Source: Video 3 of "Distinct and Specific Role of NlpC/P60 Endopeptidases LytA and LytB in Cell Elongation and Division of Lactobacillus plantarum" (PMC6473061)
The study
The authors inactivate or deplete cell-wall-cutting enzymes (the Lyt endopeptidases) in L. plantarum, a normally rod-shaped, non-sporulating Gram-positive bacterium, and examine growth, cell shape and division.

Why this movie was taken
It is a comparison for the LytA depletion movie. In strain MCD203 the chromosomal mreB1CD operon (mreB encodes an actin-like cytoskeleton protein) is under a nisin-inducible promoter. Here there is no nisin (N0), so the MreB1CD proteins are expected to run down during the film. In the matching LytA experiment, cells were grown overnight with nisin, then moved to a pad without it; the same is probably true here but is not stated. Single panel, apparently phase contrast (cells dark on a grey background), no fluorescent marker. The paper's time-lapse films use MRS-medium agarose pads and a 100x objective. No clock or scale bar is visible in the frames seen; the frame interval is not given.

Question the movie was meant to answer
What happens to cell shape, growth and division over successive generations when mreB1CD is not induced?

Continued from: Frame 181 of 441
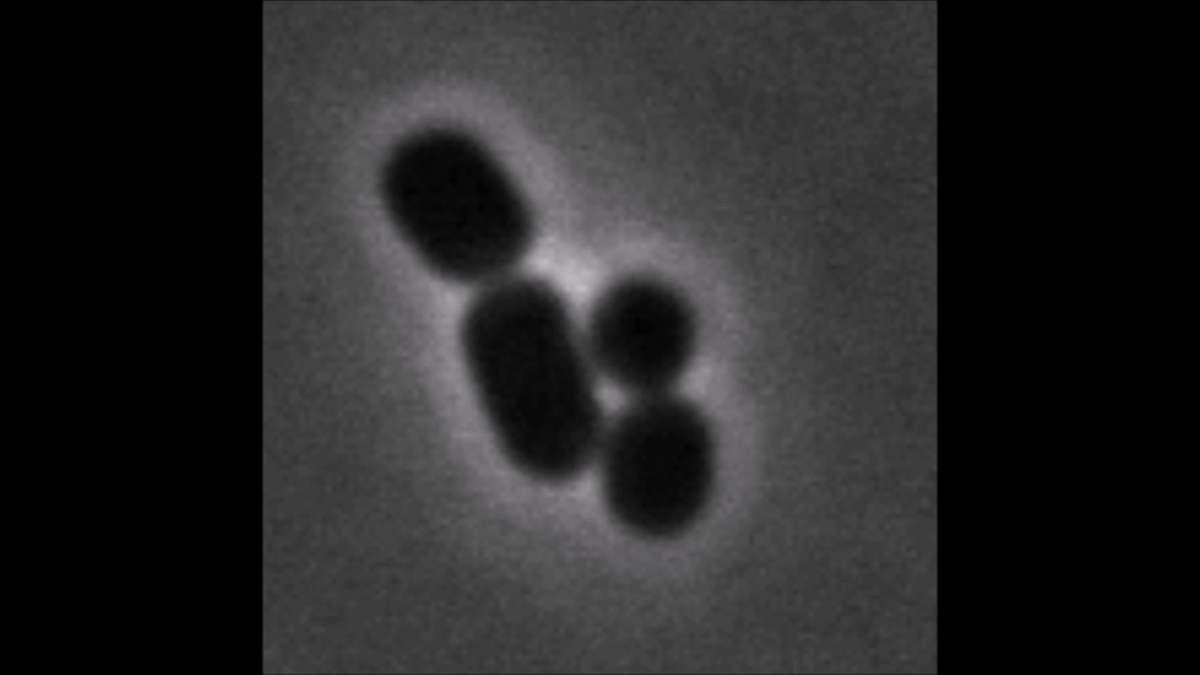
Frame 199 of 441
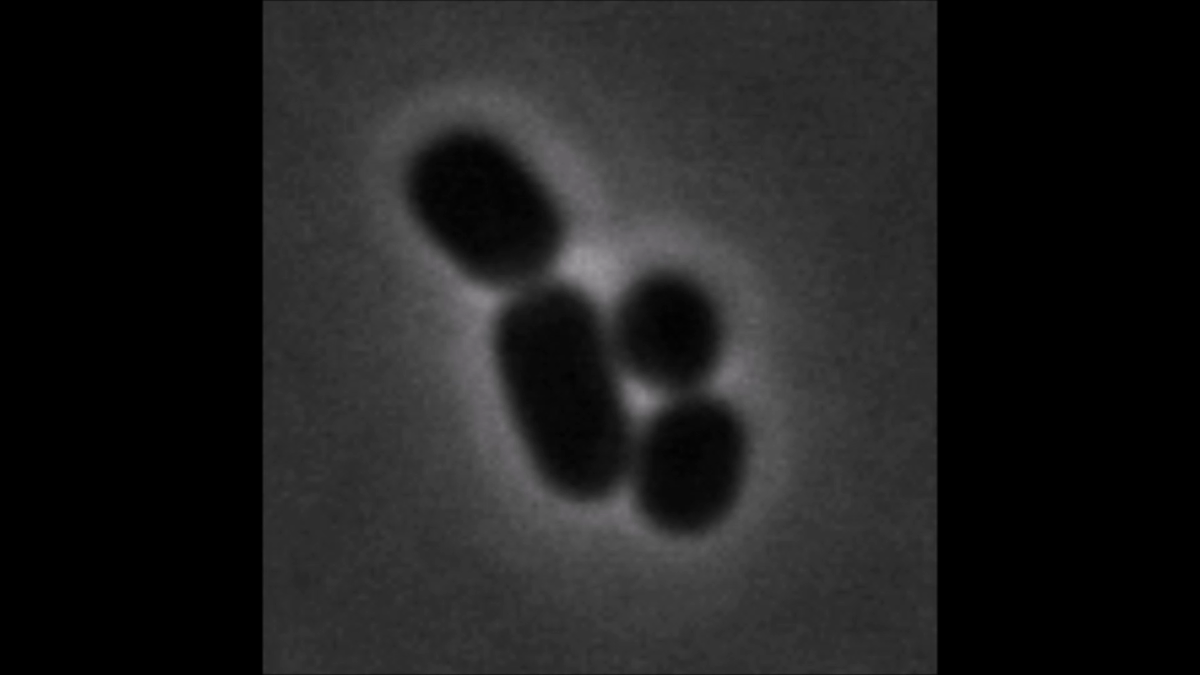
The two longer products keep elongating after septation while the two short ones stand almost still. The inner rod is the clearest case: it lengthens by roughly 7% with no widening, reaching just over twice as long as wide. Its flanks stay near-parallel with no clear waist, so this gain is probably side wall rather than new pole, and residual MreB1CD, perhaps helped by the inherited cylindrical wall, still appears to direct growth along the axis. Its outer sister lengthens by only a few per cent and remains a short, wide rod.

The smallest cell stays almost round and its stubby sister does not clearly lengthen, so neither has begun to rebuild a cylinder. That could mean too little MreB1CD for cells that start with almost no side wall, or simply a pause after division; softer focus would hide a small gain.

The stubby cell also swings at its join, where the neck has faded to a pale line. Their last septal link is probably nearly cut, or it still holds them like a hinge. The longer pair stays in contact, and no cell lyses.

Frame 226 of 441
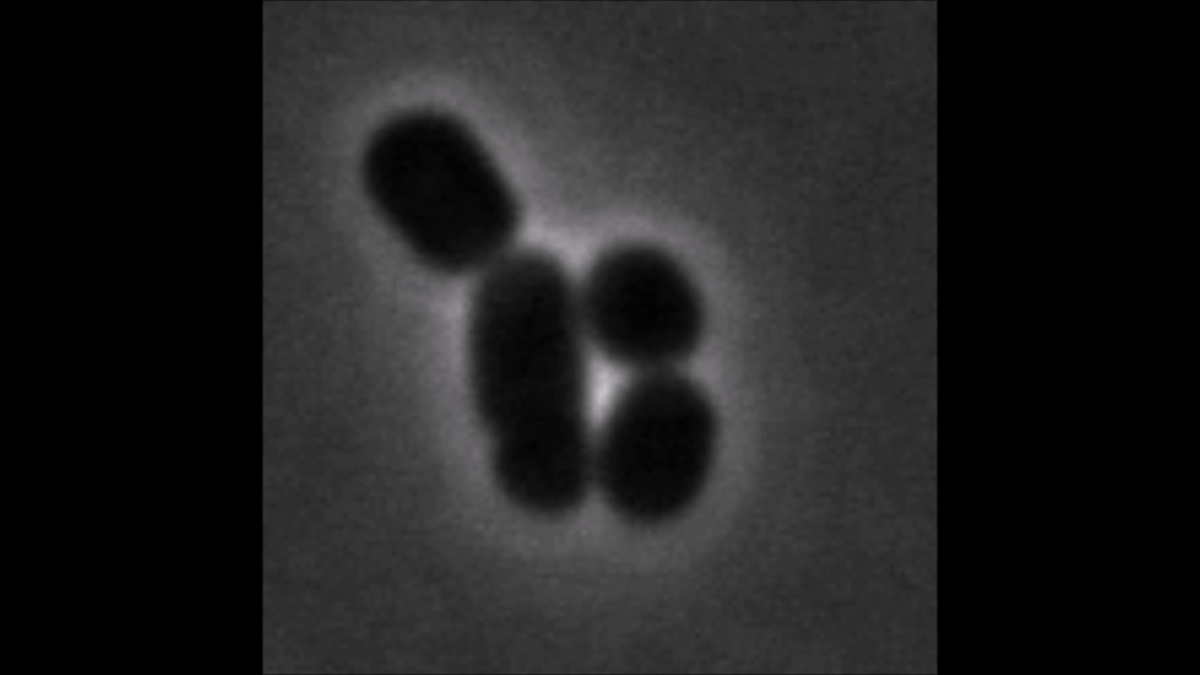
The inner rod has started another division, so a third round of septation can begin without nisin. It first lengthens by a little over a tenth with no clear widening, as expected if residual MreB1CD and inherited wall still direct side-wall growth. A notch then appears in its outer flank, faint at first and distinct by the end. FtsZ-directed septal synthesis has probably begun there, although the opposite flank barely dips. The site lies about two-thirds of the way from the pole joined to its sister, repeating the unequal placement of the first division. That could mean division-site placement is becoming less reliable, but two such cases do not tie it to depletion.

The two shortest cells now start to enlarge too, each by about a tenth in length, but they widen as well and keep curved flanks. This fits reduced width control better than the rebuilding of a cylinder, though the gain in width is small and partly focus-dependent. The outer short rod changes little. No cell visibly lyses.

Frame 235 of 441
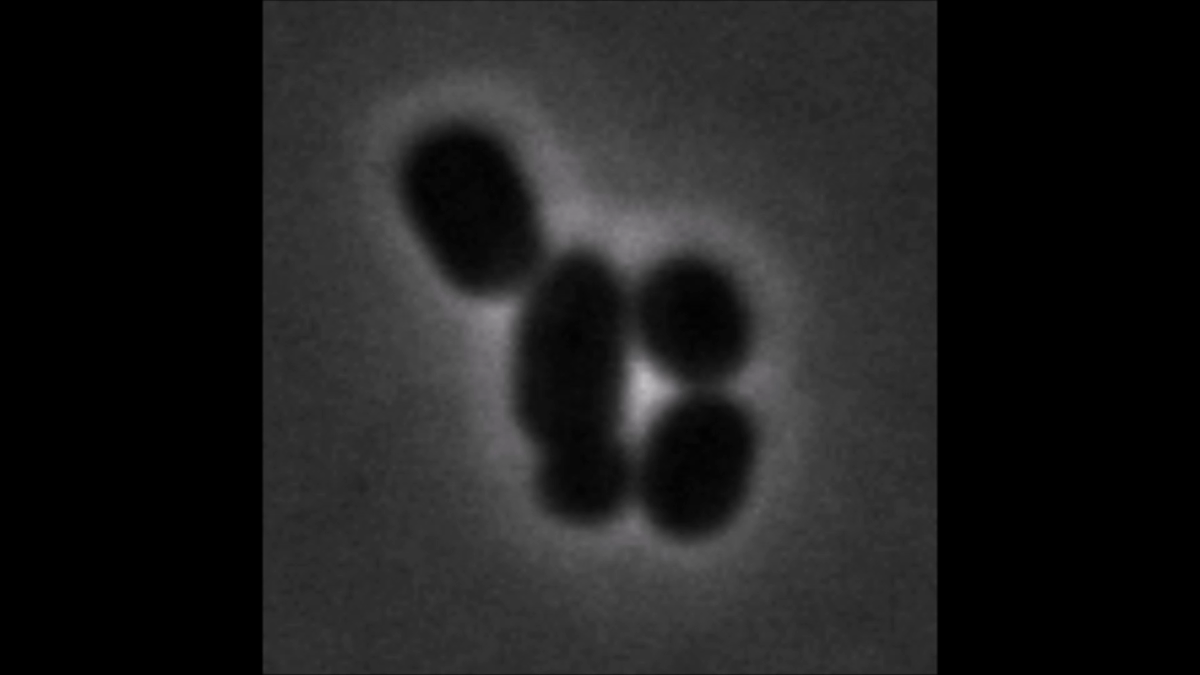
The inner rod's division has advanced to a two-sided constriction: the notch on its outer flank is deeper, and the flank facing the short cells now dips opposite it. An FtsZ-directed ring is therefore probably constricting around the circumference, with hydrolases opening the new septal wall behind it. The rod is about 5% longer, but the site stays far off-centre, setting off a small, almost round compartment of under a third of its length. The larger compartment is still elongated, though its flanks bow slightly outward and taper toward the joined pole. That could be an early loss of side-wall guidance, but softer focus makes it uncertain.

The smaller short cell lengthens slightly without widening further, and its sister barely changes, so the widening I read as reduced width control is not continuing here. The outer short rod does not clearly grow; it swings at its join with the inner rod, where a septal remnant probably still acts as a hinge. No cell visibly lyses.

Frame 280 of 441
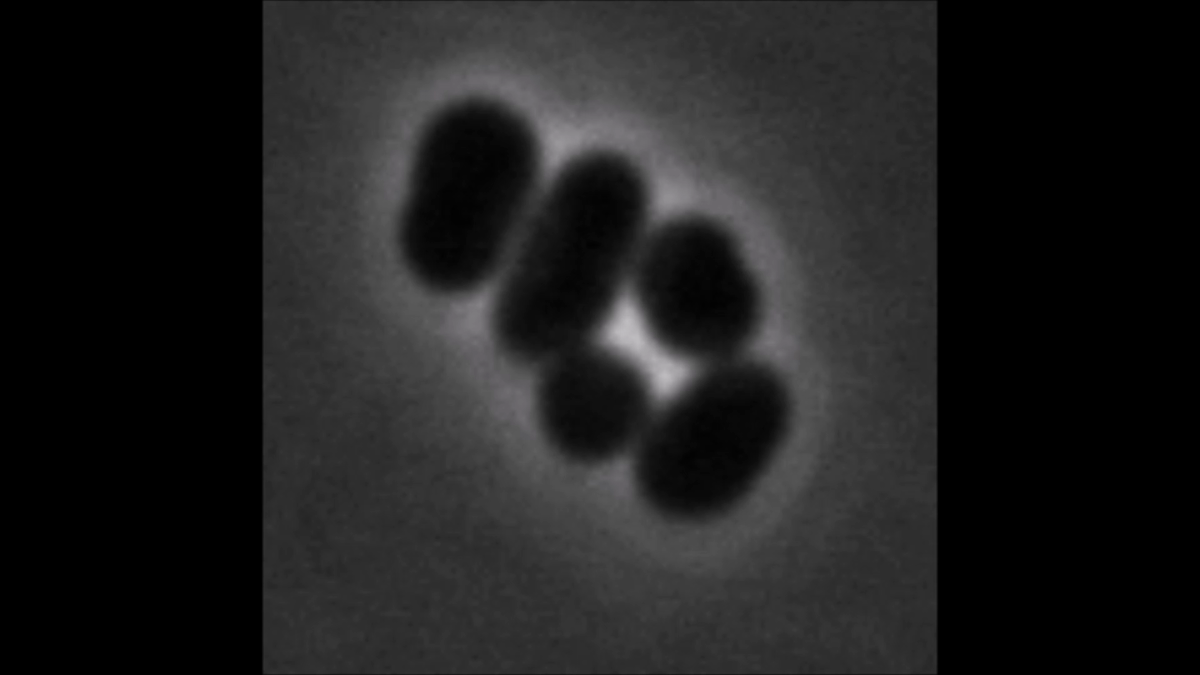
The inner rod has nearly completed its unequal division, so cell-wall cutting still works without nisin. Its off-centre waist deepens steadily to a narrow join, and the small product swells into a near-sphere about as wide as its sibling. The larger product lengthens by roughly an eighth to a sixth and ends as a fairly straight-sided rod, so the outward bowing I took as a possible loss of guidance did not last. Having almost no side wall, the sphere may simply reflect its septum's placement rather than MreB1CD loss.

The outer short rod now slides alongside the inner rod, their formerly joined poles well apart, so hydrolases have probably cut that last bridge. It lengthens modestly, with a faint new mid-cell dip.

The stubby cell lengthens by about a fifth, little wider, into a short rod; the smallest stays oval, with a slight late notch in its outer flank. Axial growth thus persists, against general loss of shape control, and no cell visibly lyses.

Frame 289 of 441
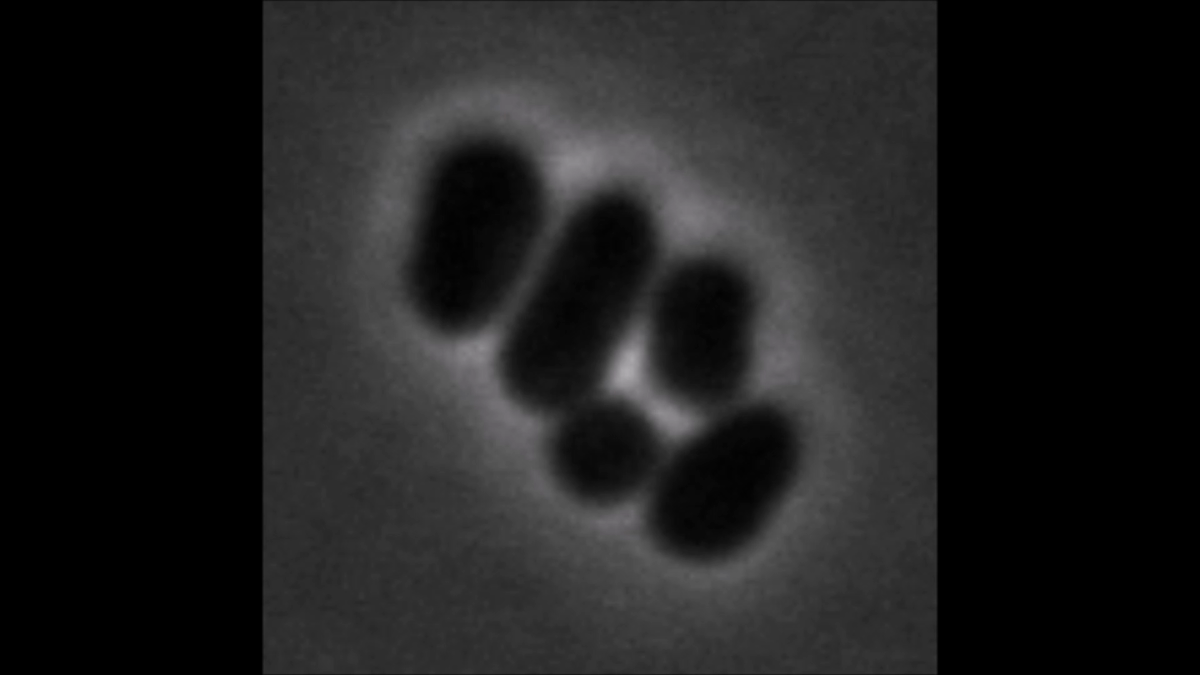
Growth is still mainly axial, and the smallest cell now gives the best evidence that side-wall guidance persists. It was oval, but both its flanks are straighter and it is narrower for its length, making it a stubby rod about one and a half times as long as wide. It also seems to have swung more upright, so part of this could be rotation or the softer focus. If real, residual MreB1CD is probably still directing insertion even in a cell born with little cylinder, weakening the case that small cells lose width control.

The inner rod lengthens by about 5% at constant width, with straight flanks and no new waist. The sphere does not clearly grow and stays against the rod's pole, perhaps still joined. The outer short rod and the stubby cell change little.

The dip in the outer short rod and the notch in the smallest cell both persist without deepening. Softer focus makes them look shallower, so they may be early division sites but cannot yet be told from uneven width. The cells pack closer together, and none lyses.

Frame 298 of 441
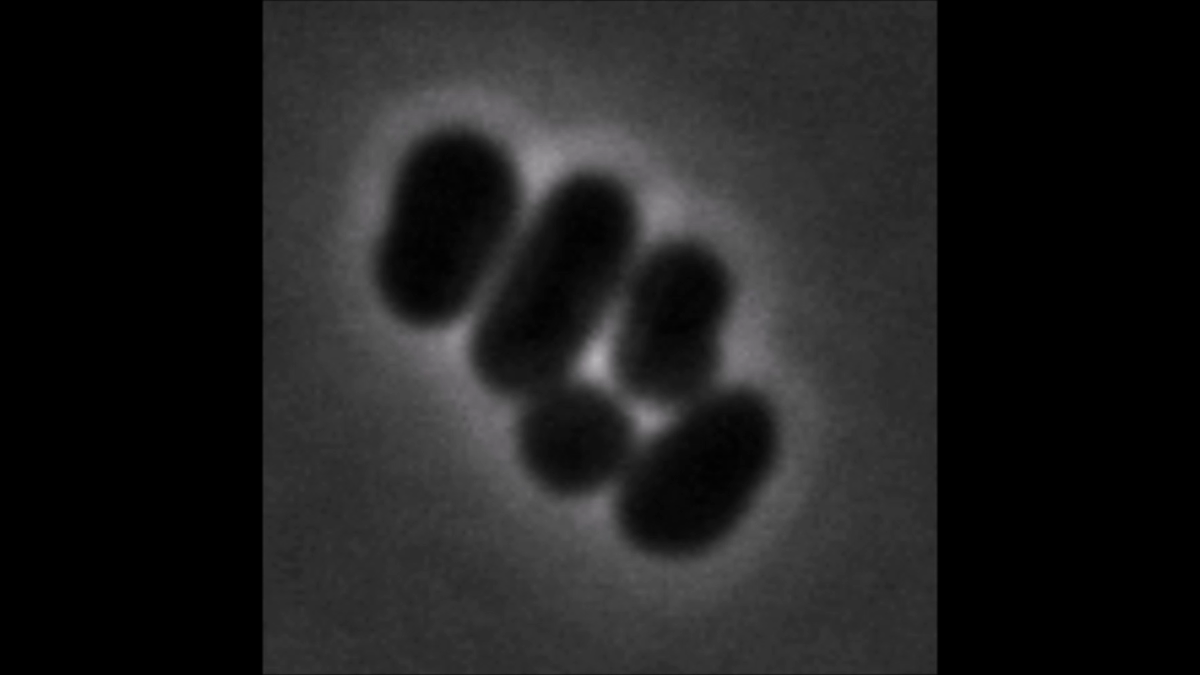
The smallest cell is now probably starting to divide: the notch in its outer flank is distinct near mid-cell, too deep for the slightly sharper focus alone to explain. FtsZ-directed septal synthesis has probably begun there, although the opposite flank shows little or no dip, so the constriction is not yet clearly two-sided. Division machinery therefore still assembles without nisin, and this site is more central than the inner rod's last one, which weakens the idea that site placement is failing.

The smallest cell also lengthens by a little under a tenth without clear widening, yet constricts while very short, so its products may again be nearly round. That leaves open whether septation is outrunning side-wall growth as MreB1CD falls.

The outer short rod keeps its mid-cell dip, but its waist is no narrower; the dip marks a step between a wider half and a narrower one. That could be an early division site or uneven width control. The sphere enlarges slightly but stays round, with no cylinder yet. The inner rod keeps straight flanks, and none lyses.

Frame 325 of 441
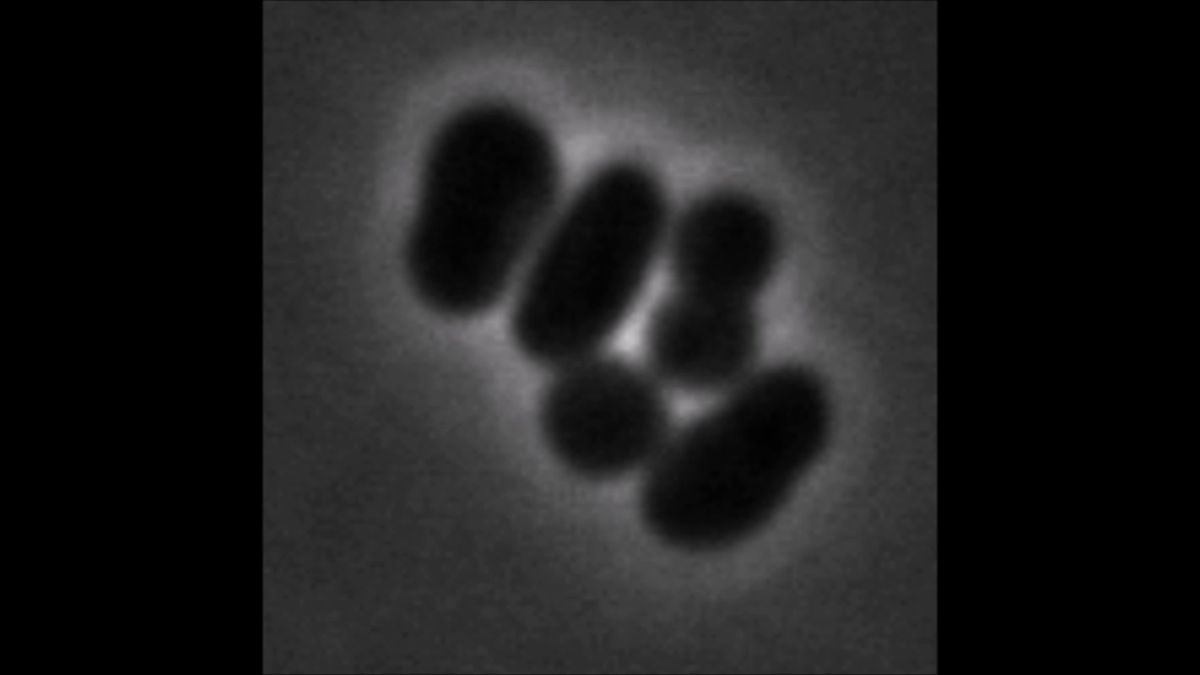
The smallest cell is dividing in earnest: its one-sided notch has become a two-sided waist, narrowed to under two-thirds of a lobe's width, so an FtsZ-directed ring is probably building septal wall around the circumference. It is roughly a quarter longer but no wider, and its two lobes are almost round. Most of the gain is therefore probably new polar wall rather than cylinder, as I suspected; changing focus makes the pace of pinching uncertain.

The sphere enlarges by only a few per cent and stays round. Growth without a clear axis is what weak MreB1CD guidance should produce, although in *B. subtilis* MreB itself moves in all directions in round cells (PMC5854468), so a cell born almost without side wall may have trouble choosing an axis even with the protein.

The stubby cell argues against general loss: it lengthens by nearly a fifth at constant width into a proper short rod. The outer short rod lengthens slightly, and its wider half broadens more than its waist narrows. The inner rod stays straight but has stopped lengthening and looks about a tenth shorter, perhaps through tilt, so its straightness may only preserve old wall. None lyses.

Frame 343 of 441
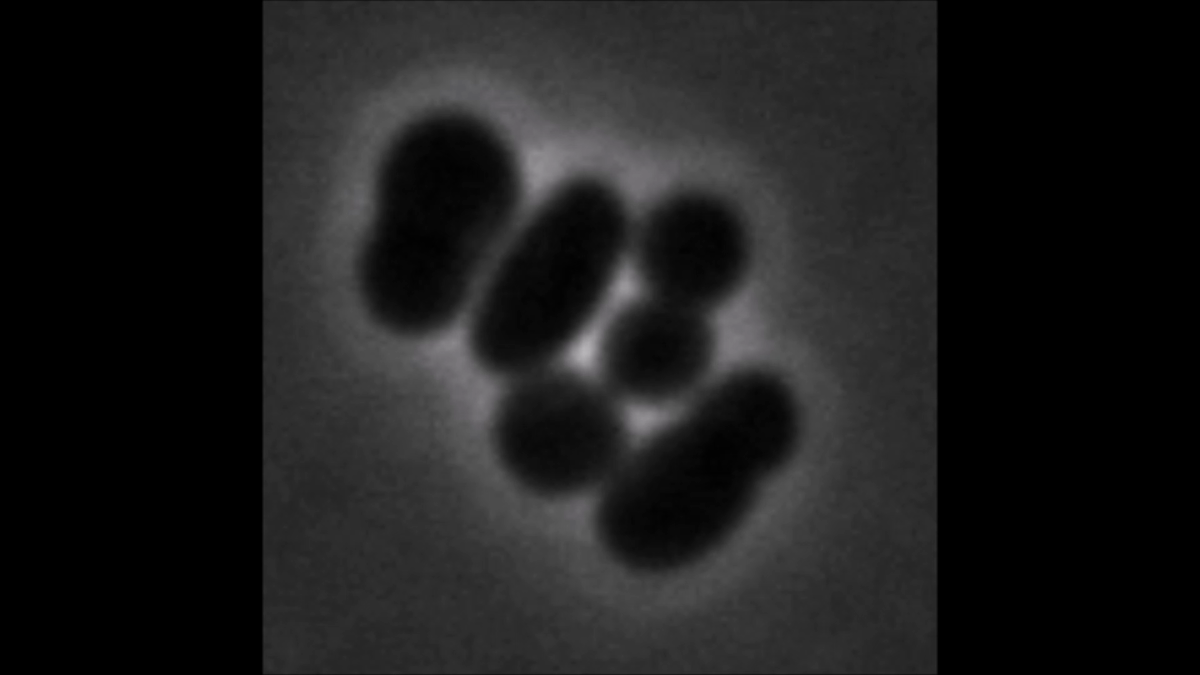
Shape control now differs sharply from cell to cell. The smallest cell's waist narrows to a tight neck between two almost perfect spheres, the pair being only about an eighth longer. Septal synthesis and hydrolysis have therefore turned nearly all its wall into poles, with turgor rounding each half; the two still touch and may be joined.

The outer short rod is swelling on one side of its dip. The half that carries the founder's old pole is now conspicuously wider than the other, by about a quarter, while the waist between them stays the same width. Its notch looks deeper because that half bulges, so this is lost width control more than advancing constriction.

The stubby cell behaves differently: it lengthens by another tenth or so at constant width, becoming the longest undivided cell in the colony, and begins dividing with a notch on its outer flank about a third of the way from its free pole. This third clearly unequal site revives the possibility of unreliable placement.

The older sphere enlarges by about 5% without forming a cylinder, consistent with weak MreB1CD guidance in the smallest-born cells. The inner rod remains straight-sided but still does not grow. None lyses.

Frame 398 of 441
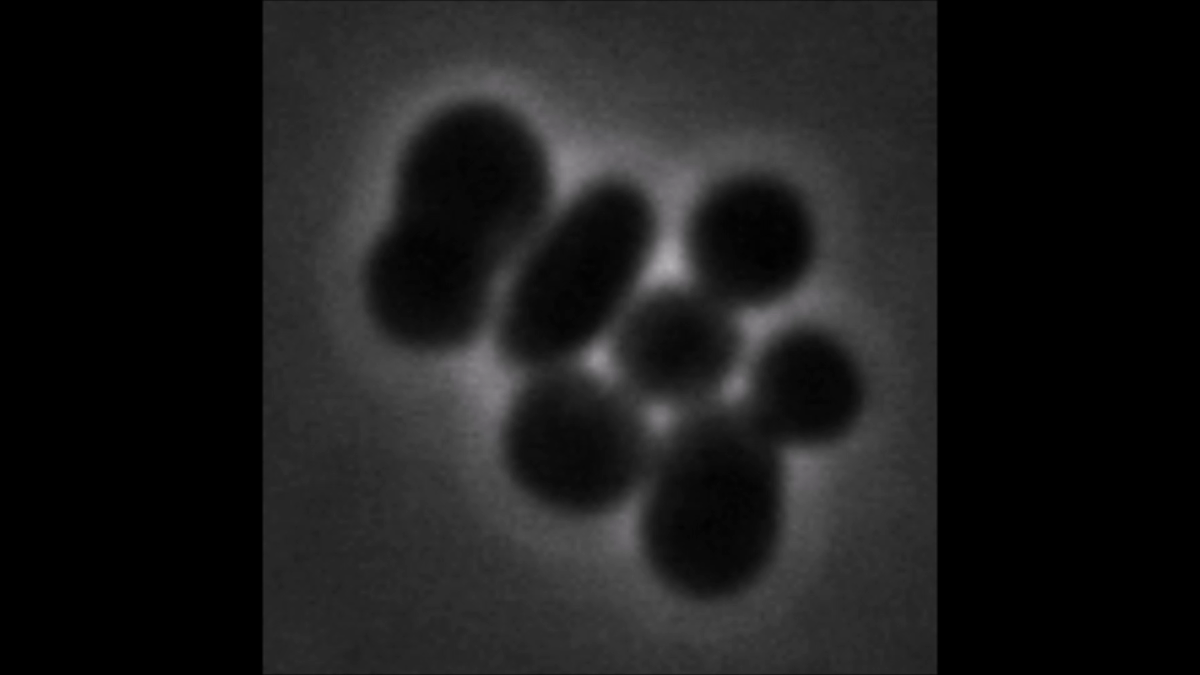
Growth has now become mainly swelling, the clearest sign so far that cells are losing side-wall guidance as MreB1CD probably runs down. The smallest cell's two spherical products and the older sphere widen, mostly by about a tenth or more, without forming a cylinder, so new wall is probably being added at septa or all over the surface rather than along one axis.

The outer short rod shows the same loss most plainly. The half carrying the founder's old pole balloons to about one and a half times the inner rod's width, and the other half also broadens, yet the waist between them is no narrower than before. The cell is widening on both sides of a division site that has hardly advanced.

Septation does continue in the stubby cell, which pinches steadily into a sphere and a larger product that bend at their join, perhaps still linked. That product broadens into an egg shape, no longer a short rod.

The inner rod keeps straight sides but loses a little more length instead of growing. Because a stalled cell may simply preserve old wall, its rod shape says nothing about current MreB1CD. None lyses.

